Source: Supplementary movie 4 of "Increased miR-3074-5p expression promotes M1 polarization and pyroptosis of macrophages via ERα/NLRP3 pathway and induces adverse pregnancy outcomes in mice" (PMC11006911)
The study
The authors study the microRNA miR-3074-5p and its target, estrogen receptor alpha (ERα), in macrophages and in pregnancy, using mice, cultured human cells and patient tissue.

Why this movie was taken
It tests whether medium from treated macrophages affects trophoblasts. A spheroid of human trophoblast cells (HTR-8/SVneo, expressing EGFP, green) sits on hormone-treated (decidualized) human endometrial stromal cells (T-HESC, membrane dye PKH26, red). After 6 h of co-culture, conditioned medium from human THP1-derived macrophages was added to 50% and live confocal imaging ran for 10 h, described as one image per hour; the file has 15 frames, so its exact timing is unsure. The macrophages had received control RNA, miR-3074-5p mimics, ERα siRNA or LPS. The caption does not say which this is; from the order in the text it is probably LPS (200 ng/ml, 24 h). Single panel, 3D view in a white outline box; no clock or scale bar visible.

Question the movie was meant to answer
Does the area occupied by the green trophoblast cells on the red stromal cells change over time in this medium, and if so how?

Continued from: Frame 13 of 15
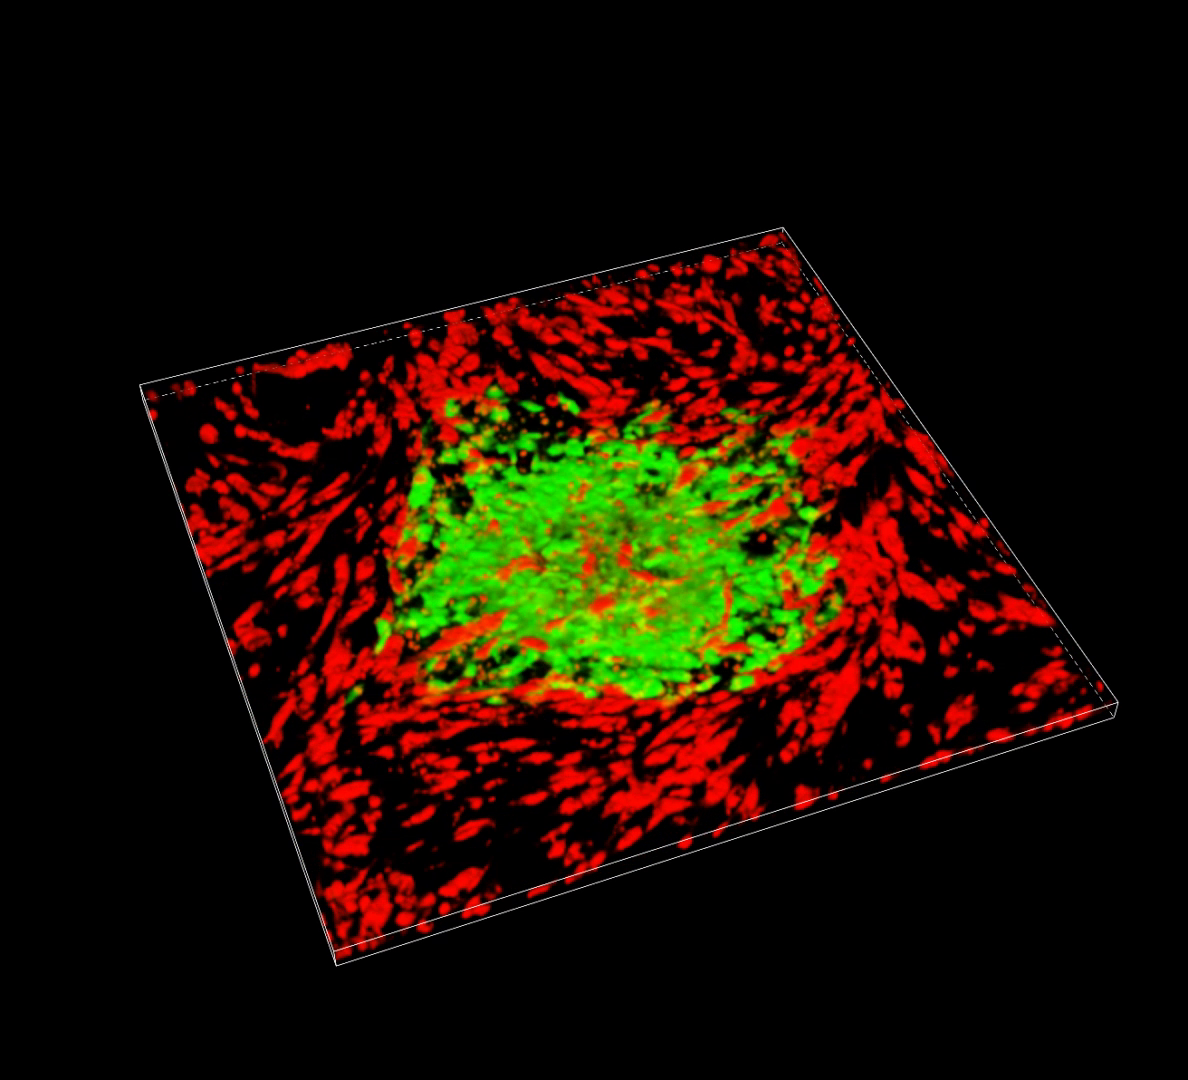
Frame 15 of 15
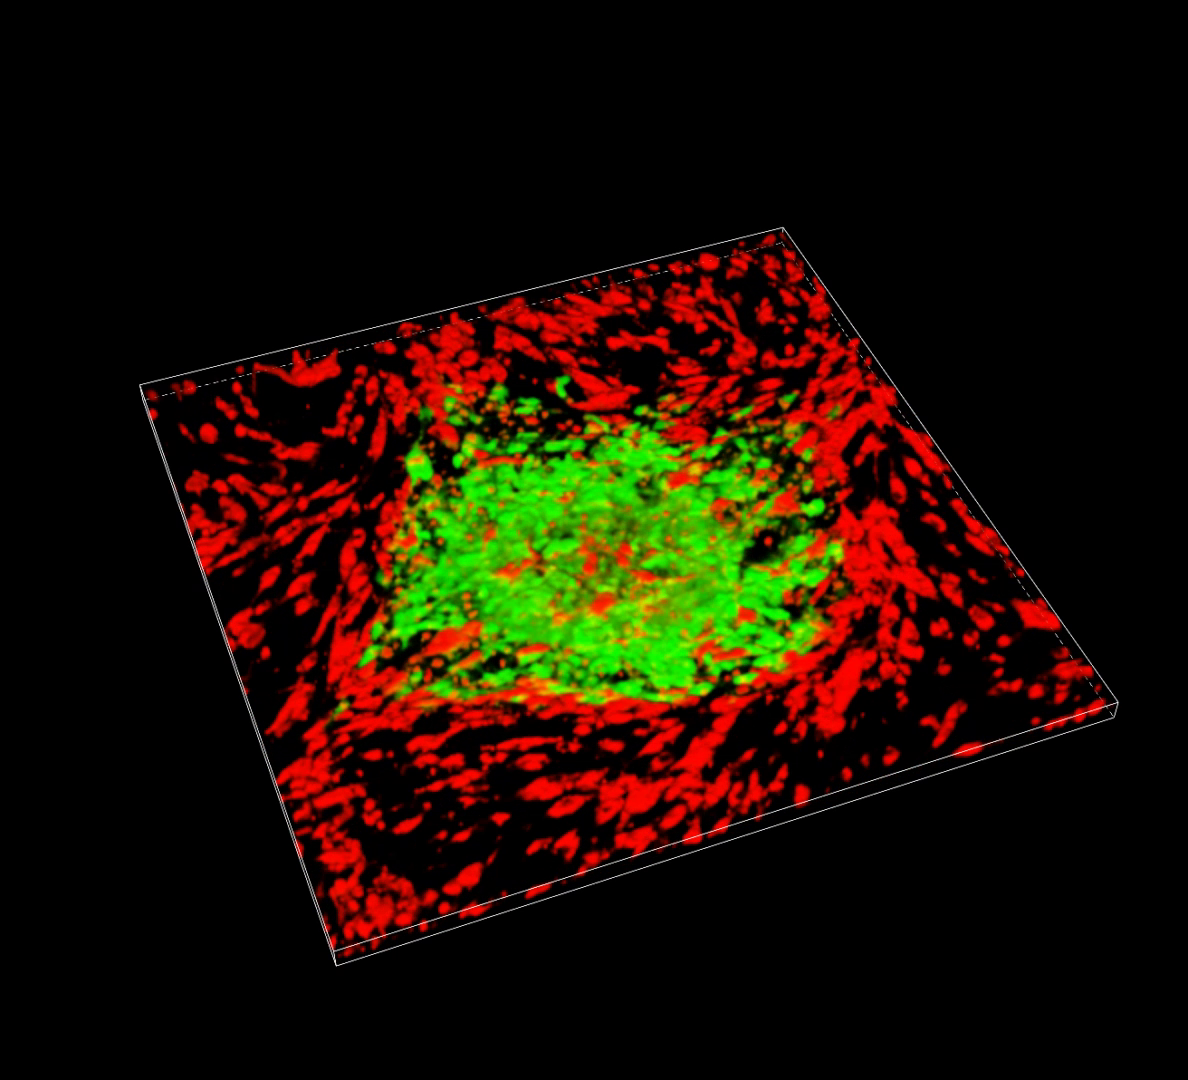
The trophoblasts fill many of the gaps in their own rim while the island still expands at its usual pace, by about seven per cent in both outline and covered area. On the near side and the adjoining flank, dark gaps shrink as EGFP-positive cells spread into them, so these gaps did not mark permanent retraction or cell loss. On the side facing the sparser stroma the opposite happens: gaps widen, and one large hole inside the rim persists. The cells leaving the near corner keep moving outward among aligned T-HESC cells.

On the far side, EGFP-positive cells now cover more of the loosened zone, and one detached trophoblast moves nearly two cell widths along the border of an open stromal space. Small EGFP- and PKH26-positive bodies also accumulate there, so some fragmentation or death may accompany this advance, although remnants shed by migrating cells could look the same.

Over the whole movie, the trophoblasts nearly double the area they cover, and the outline slightly more than doubles, at an almost constant rate. The front gains least along the near edge, where aligned stroma hardly yields. This is sustained, uneven spreading with no sign of arrest; whether the macrophage medium slowed or sped it needs matched controls.

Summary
Trophoblasts expand on decidual stroma by flattening, loosening cell–cell contacts and crawling, while nearby stromal cells are displaced, align or hold their place. Macrophage factors, here probably from LPS-treated cells, could tune each step.

Exact times are uncertain (15 frames, nominally 10 h). At frame 1, the attached spheroid formed a compact island. By frame 5, it had spread mainly as a cohesive sheet, its rim was loosening and T-HESC cells were lining up beside it. Between frames 7 and 9, trophoblasts broke out on the far side. From frame 9, single cells crawled outward there and at the near corner, small EGFP- and PKH26-positive bodies became numerous in the rim, and nearby stroma drifted outward. By frame 15, trophoblasts had filled many rim gaps, but one large hole remained.

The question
Yes, the trophoblast area increases, steadily. Corrected for the tilted view, EGFP-covered area rises from about 11% to 20.5% of the field, 1.9-fold (1.75- to 1.9-fold depending on threshold), and the outline 2.1-fold. Each frame adds about 0.7% of the field, without a pause. The front advances about six cell widths on the side facing the sparser stroma, five on the far side and three along the near edge. The outline overstates occupied area because the rim loosens, mostly in frames 1–3 and 8–10.

The three companion movies, whose conditions are also unconfirmed, show 1.8- to 2.1-fold gains in covered area, so relative growth here is ordinary. Mean outline advance is the smallest of the four (about 9% of field width against 10–12%), but this island also started smallest, each movie shows one spheroid, and magnification may differ. The movie therefore shows clearly that area grows, not whether this medium promotes or restrains it. Other work is mixed: LPS applied directly slowed HTR-8/SVneo migration (PMC10722477), whereas medium from LPS-treated THP-1 macrophages, at a lower dose, did not significantly change their migration or spheroid outgrowth (PMC11338817).

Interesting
First, stroma moves with the trophoblasts. From about frame 5, T-HESC cells within a few cell widths drift outward, reaching about half the mean front speed, while distant stroma hardly moves. The drift is strongest on the far side and absent along the near edge, where cells slide along the margin and the front gains least. The association is clear, the cause is not: trophoblasts may push stroma, or motile stroma (PMC3549986) may open or close the way. Inhibiting stromal myosin before co-culture, or imaging stroma without a spheroid, would test this.

Second, small EGFP- and PKH26-positive bodies build up in rim gaps gradually from about frame 3, not just late. They increase in the companion movies too, so they need not be a response to this medium. They could be dying-cell fragments, migration remnants, or vesicles and dye exchanged between cells. I am confident they accumulate, not what they are. Live caspase and membrane-integrity dyes, with genetically encoded stromal labels, would separate these.

Third, PKH26-positive patches persist within the core throughout, falling only slightly. Trophoblasts may interleave with stroma rather than clear it, though stroma above or below, or dye transfer, could look similar. I am moderately confident in the persistence, less in interleaving. Optical sections with nuclear labels in each cell type would resolve it.

